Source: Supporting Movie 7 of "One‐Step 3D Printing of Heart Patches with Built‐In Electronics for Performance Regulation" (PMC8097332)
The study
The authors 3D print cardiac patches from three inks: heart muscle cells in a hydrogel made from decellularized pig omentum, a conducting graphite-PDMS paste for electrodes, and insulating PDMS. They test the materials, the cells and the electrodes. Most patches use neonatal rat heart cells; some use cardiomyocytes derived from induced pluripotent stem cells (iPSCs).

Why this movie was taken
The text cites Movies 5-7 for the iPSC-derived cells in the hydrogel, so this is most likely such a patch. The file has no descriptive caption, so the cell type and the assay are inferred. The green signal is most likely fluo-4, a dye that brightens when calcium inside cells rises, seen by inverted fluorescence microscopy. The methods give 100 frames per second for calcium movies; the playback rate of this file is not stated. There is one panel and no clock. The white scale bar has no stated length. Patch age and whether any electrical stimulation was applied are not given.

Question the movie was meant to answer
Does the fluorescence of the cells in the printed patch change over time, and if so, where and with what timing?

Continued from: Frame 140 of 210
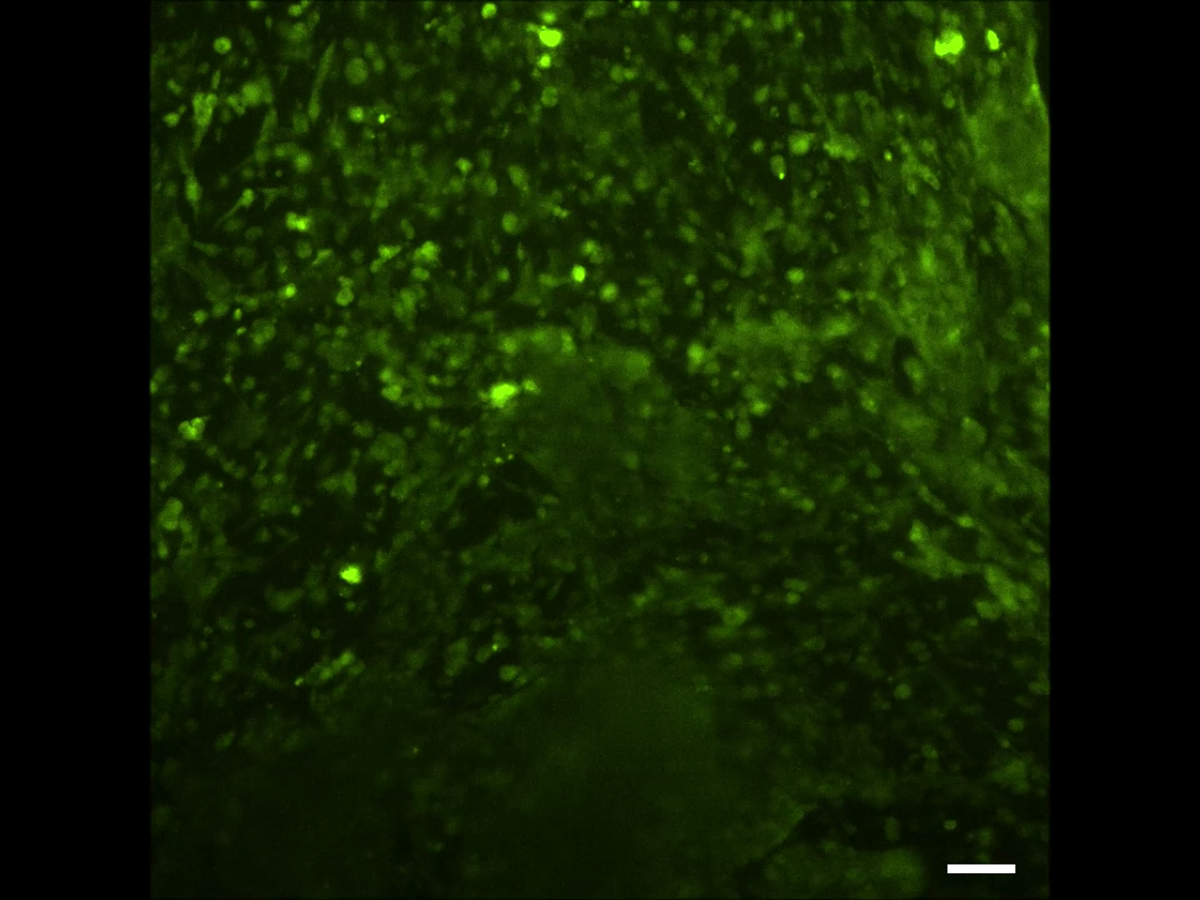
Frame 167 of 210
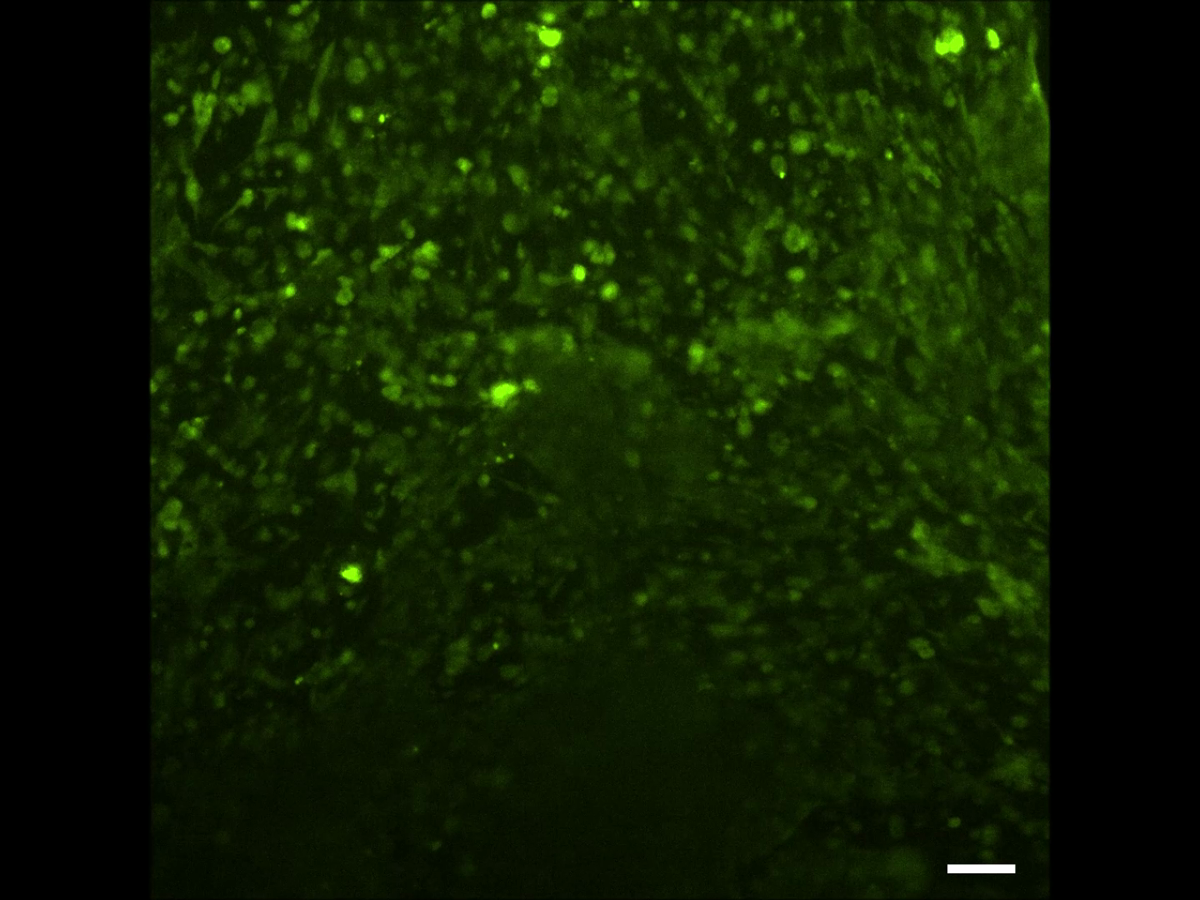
The third beat fires the flank but fails to reach the lobed cluster. The strand-like tissue brightens to about frame 148 and the dense margin to about 152, then both dim, probably as SERCA and the exchanger clear calcium. The band of cells between strand and cluster fires too, yet the cluster, expected within about five frames, shows no upstroke, and the deep mass only keeps dimming. This looks like conduction block at the cluster's edge. The cluster had rested about as long as before its previous beat, so its own refractoriness explains this poorly. A weak bridge, or bridge cells disturbed by the mass's late beat, is more likely. The flank-to-cluster sequence I inferred is therefore unreliable.

The clump below the strand fades from about 142 and fires again at 157, while the flank stays in recovery. It keeps its 24-frame rhythm and the flank again ignores the second of two impulses.

With mass and cluster silent, cells across the patch shift toward the flank and margin, most at about frame 153, just after the flank's calcium peak, then return. A smaller shift toward the clump side follows at about 165. Flank and clump, or tissue beyond them, are therefore probably contractile, though they pull less than the mass.

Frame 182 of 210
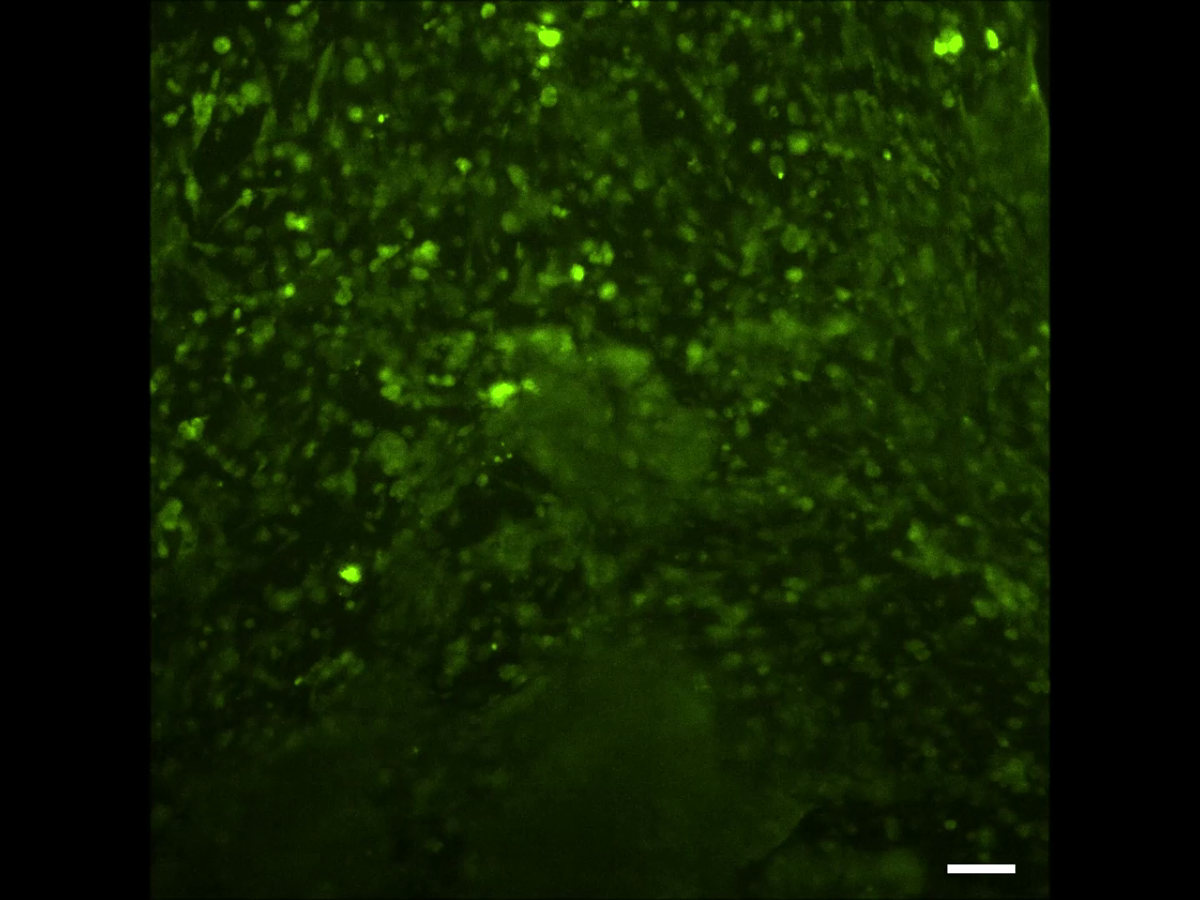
The deep mass fires first this time, and the lobed cluster follows it, so activation now runs opposite to the expected direction. The mass is dark through frame 177 and brightens by 178 to 179, when cells between it and the cluster also begin to rise. Cells just below the cluster follow at 180 and its lobes and the clumps beside it at 181; all are clearly bright by 182. The strand-like flank keeps dimming, so it did not launch this beat. The clump below the strand fires at 181, exactly on its 24-frame schedule, but too late and too far away to have started the mass. The order fits excitation crossing from mass to cluster through the intervening cells, though a source out of focus could drive both.

The mass's onsets now fall near frames 46, 113 and 178, about 66 frames apart. That regularity favours its own pacemaker over the delayed conduction from the flank I proposed earlier. The cluster, which skipped the flank's third beat, is plainly still excitable, so that failure was probably temporary refractoriness or weak coupling.

The mass's margin and its flank-side neighbours already shift toward the mass by 182, probably early contraction.

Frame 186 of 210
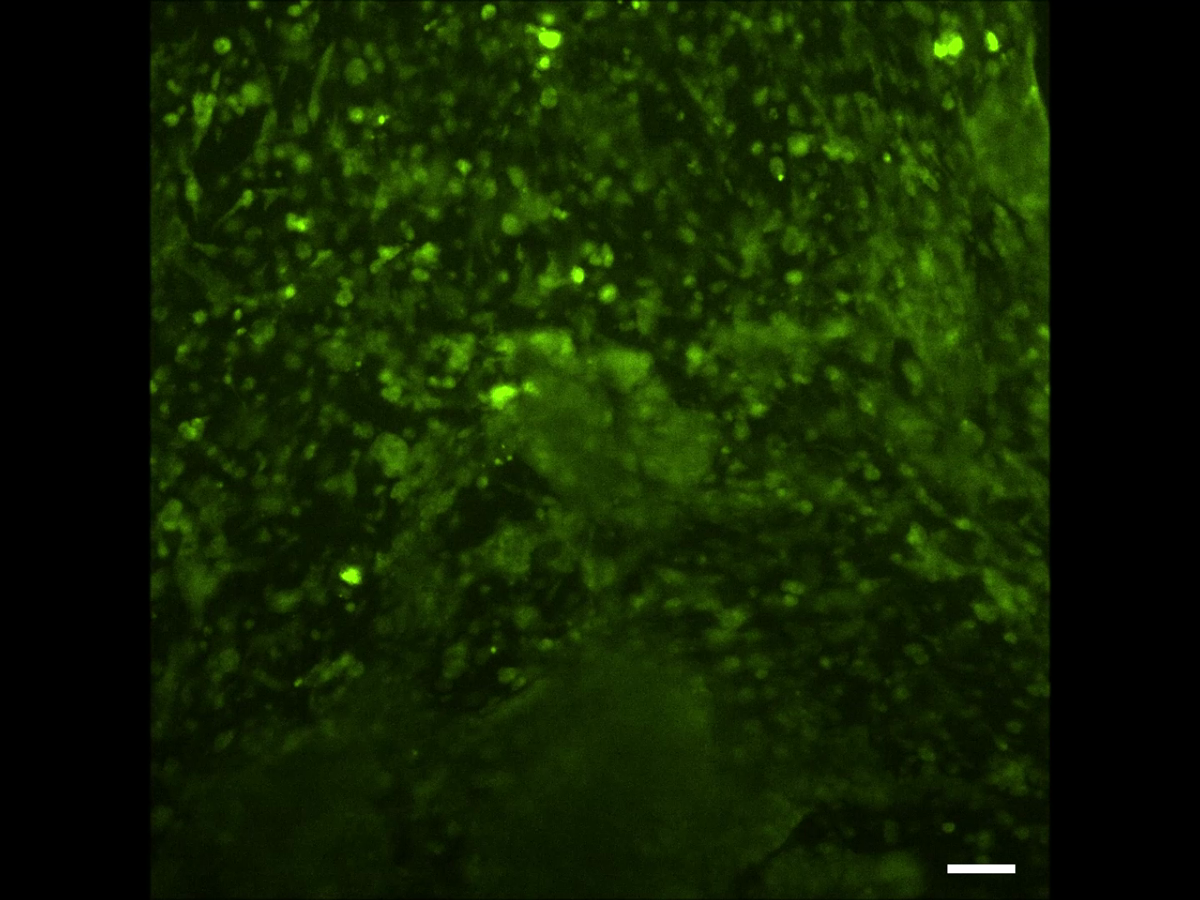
The strand-like flank fires its fourth beat, this time just after the lobed cluster, so nearly the whole joined tissue is now active. The lower strand edges up by frame 183, the strand core and upper flank jump at about 184, the dense margin tissue follows by 185, and all climb steeply to 186. The clump below the strand, which fired at 181, is still brightening, so the flank's usual trigger again came first, by about three frames. Cells bridging the cluster and the strand had also fired at 181 with the cluster, so excitation may have entered from there too; the flank fired about a frame sooner after the clump than in earlier beats. The fast pacemaker alone would suffice.

The flank led the deep mass by about five frames in the first full beat and now trails it by about as much, as two clocks with 48- and 66-frame periods would. That earlier "spread" into the mass may have been coincidence.

Clumps beyond the cluster also brighten, consistent with outward spread. Cells above the mass and on the flank side shift toward it, so its contraction is under way.

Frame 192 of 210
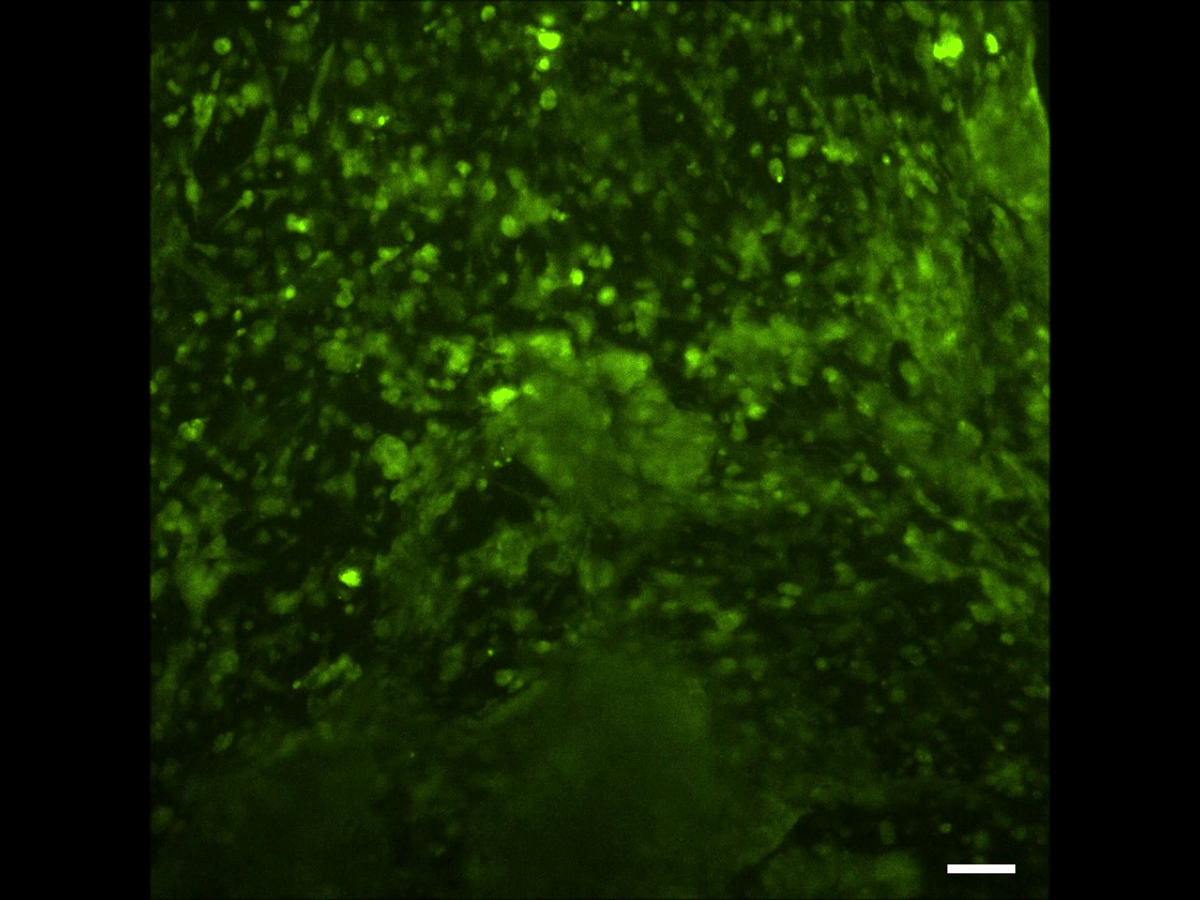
The joined tissue is now nearing a shared calcium peak, with flank, cluster and deep mass all elevated together. The strand-like flank and dense margin tissue jump quickly and then keep climbing more slowly to the end of the interval, so calcium entry and release there still exceed removal by SERCA and the exchanger. The lobed cluster and deep mass, which fired earlier, also rise further. The clump below the strand levels off at about frames 190 to 191, soonest of all although it fired with the cluster, so its transient is the briefest. Clumps beyond the cluster and toward the opposite side keep brightening, consistent with late recruitment through sparse gap junctions, although slower local rise kinetics could look similar.

Contraction is now strong: flank-side cells, cells below the cluster and cells above the mass all move toward the mass, and its lower margin draws inward, while far opposite cells shift much less. Force again follows the calcium rise. The mass and flank now overlap almost fully, unlike their out-of-step second beat, so they probably pull together. This overlap does not prove coupling, because two independent rhythms would sometimes coincide.

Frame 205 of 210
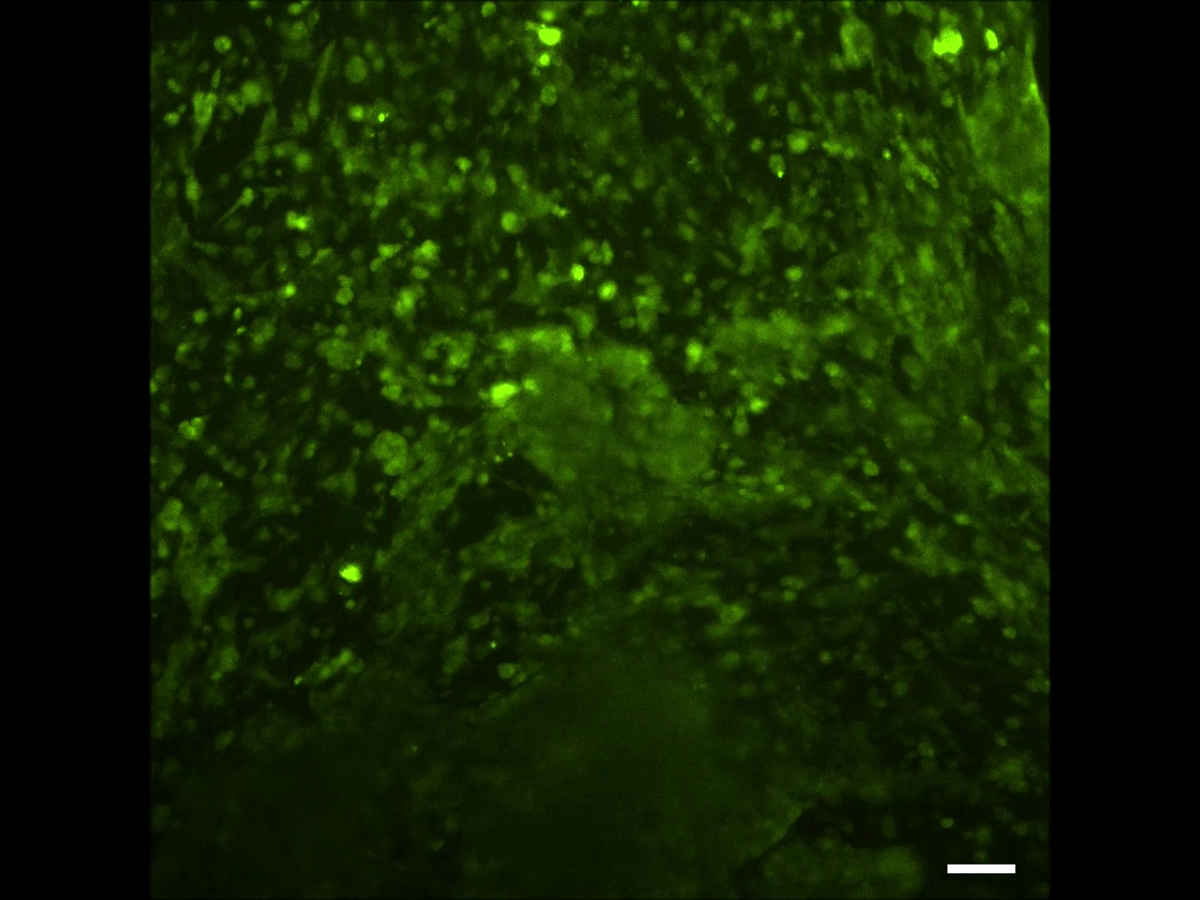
The joined tissue passes its shared calcium peak and begins to recover, probably as SERCA and the exchanger overtake calcium release. The strand-like flank peaks at about frame 195 to 196 and then dims steadily, with the dense margin tissue peaking at about 199. The lobed cluster and the deep mass hold until about 200 and then fall at a similar pace. A group of cells between cluster and flank stays comparatively bright, peaking only at about 201. The clump below the strand has been fading since about 191, then starts a new upstroke at 205, again 24 frames after its last.

The flank was the last large region to fire, yet it recovers before the cluster and mass: it rises for about 12 frames and they for nearly 20. Early recovery there therefore reflects a briefer calcium transient whatever the firing order, and is no evidence for conduction.

Flank-side and central cells move back away from the mass from about frame 196 and its lower margin shifts outward, consistent with relaxation. Cells at the top of the patch drift the same way, so a whole-gel shift may contribute. A rounded cell also comes into focus, so out-of-plane motion may exaggerate some dimming.

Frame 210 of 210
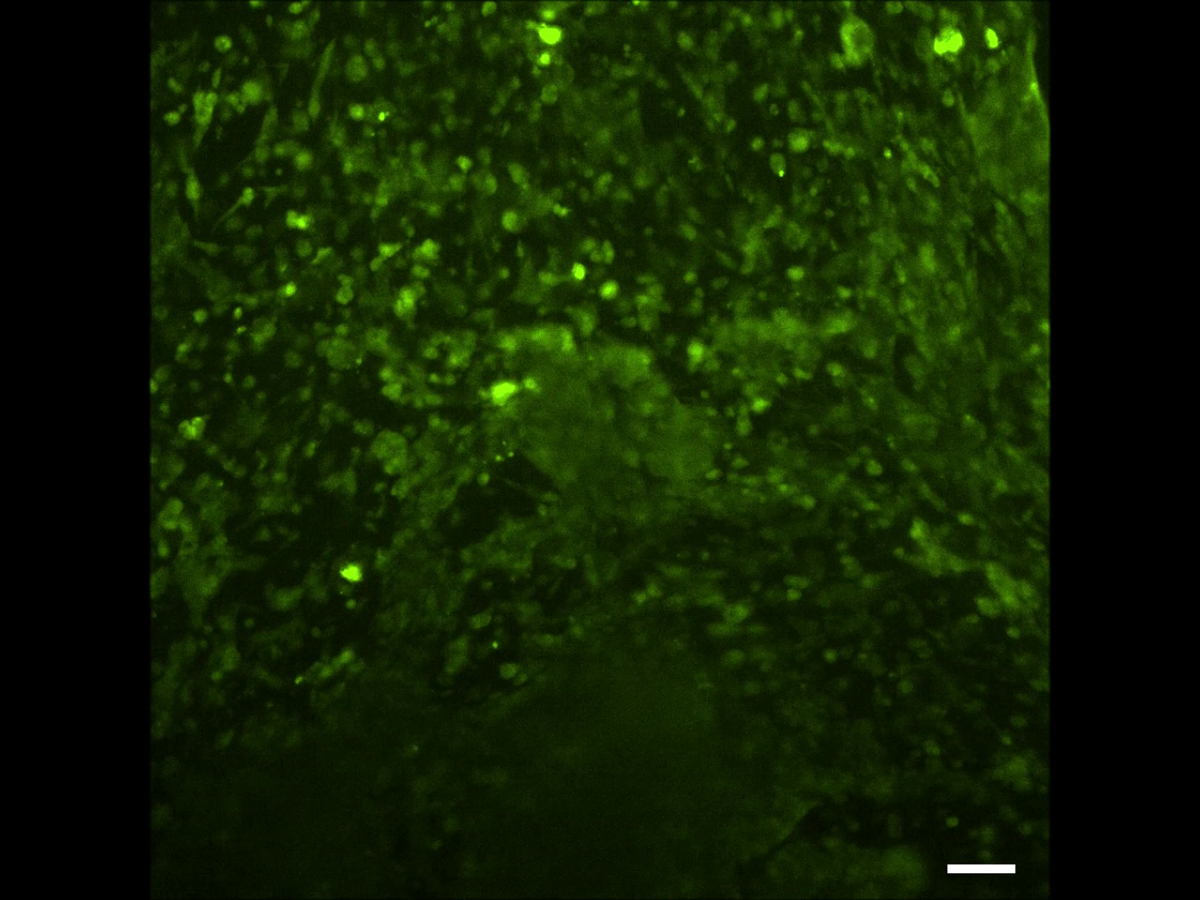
The joined tissue is still recovering from its shared beat as the movie ends, while the clump below the strand continues an extra beat of its own. The strand-like flank, dense margin tissue, lobed cluster and deep mass all dim smoothly, probably as SERCA and the exchanger clear calcium. Flank-side cells and the mass's lower margin move further outward, while opposite-side cells move little, so relaxation continues.

Against this decline, the clump keeps brightening to frame 210 from its onset at 205, roughly midway between flank beats. It has now fired nine times, at 24-frame intervals without a miss, and four of those firings came three to four frames before a flank beat. A fast local pacemaker that drives the flank only on alternate beats is therefore the best reading. The clump may also be the visible edge of a larger pacemaking tissue, since the gel's pull during its beats points beyond it, out of view. So regular a rhythm could also be paced locally.

Overall, the patch contains excitable, contractile tissue with at least two independent rhythms, 24 frames for clump and flank and about 66 for the deep mass, so any coupling between its regions is incomplete. Whether pacing contributed cannot be determined here.

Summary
The patch is probably engineered heart tissue whose cardiomyocytes cycle calcium: excitation opens L-type channels, the sarcoplasmic reticulum releases calcium, and SERCA and the exchanger clear it. If the dye is fluo-4, the movie starts during the decline of one transient. A clump below the strand then fires every 24 frames, at 13, 37, 61, 85, 109, 133, 157, 181 and 205. The strand-like flank fires near 41, 89, 137 and 184, three to four frames after alternate clump beats. The lobed cluster follows the flank by about five frames in the first two of these beats, skips the third, and fires before the flank in the fourth, just after the deep mass. The mass keeps different time, with onsets near 46, 113 and 178. Transients jump within a few frames, climb more slowly for 8 to 20, and fall over tens. Cells move toward the mass whenever it fires, and recoil as it dims; smaller shifts accompany the flank's and the clump's beats. Many scattered cells stay steady and may be non-muscle, quiescent or damaged. The regions therefore beat repeatedly, but are at most partly coupled.

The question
The movie clearly answers that fluorescence changes, and where: repeatedly in the clump, flank, cluster, deep mass and several smaller groups, but little in many scattered cells. Frame 49 shows flank and cluster active with the mass rising; frame 97 shows flank and cluster active with the mass dark; by 167 the cluster is dark while the clump below the strand is bright. Renewed rises near 41-46, 89, 137 and 178-184 exclude bleaching as the main cause.

Timing is answered only partly. Order and frame intervals are visible, but the playback rate is unknown, so rates in seconds are not. Conduction, pacing and the dye's identity remain inferred, and focus changes affect some signals.

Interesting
1. The deep mass fires about every 66 frames and the flank every 48, and their order reverses between beats. The gel's strongest pull follows the mass, even when the rest is relaxing. This could mean separate pacemakers with weak coupling. Confidence is moderate, from three mass onsets. Longer recordings, cutting the bridge between them, or gap-junction block would test it.

2. The clump below the strand fires every 24 frames without a miss, and the flank answers only every second time, with the intervening clump beat falling near the peak or early decline of the flank's transient. It is probably a fast pacemaker with 2:1 block into the flank, perhaps the edge of larger tissue out of view or a locally paced site. Confidence is moderate to high for the 2:1 timing, lower for its cause. Voltage imaging, or local ablation of the clump, would show whether the flank depends on it.

3. The cluster skips the flank's third beat although it had rested about as long as before its previous beat, and although the band between strand and cluster fired. The mass's late beat may have left bridging cells refractory, or the bridge may be too weak to conduct reliably. Confidence is low. Pacing flank and mass at varied intervals while imaging voltage, with connexin-43 staining afterwards, would separate these.

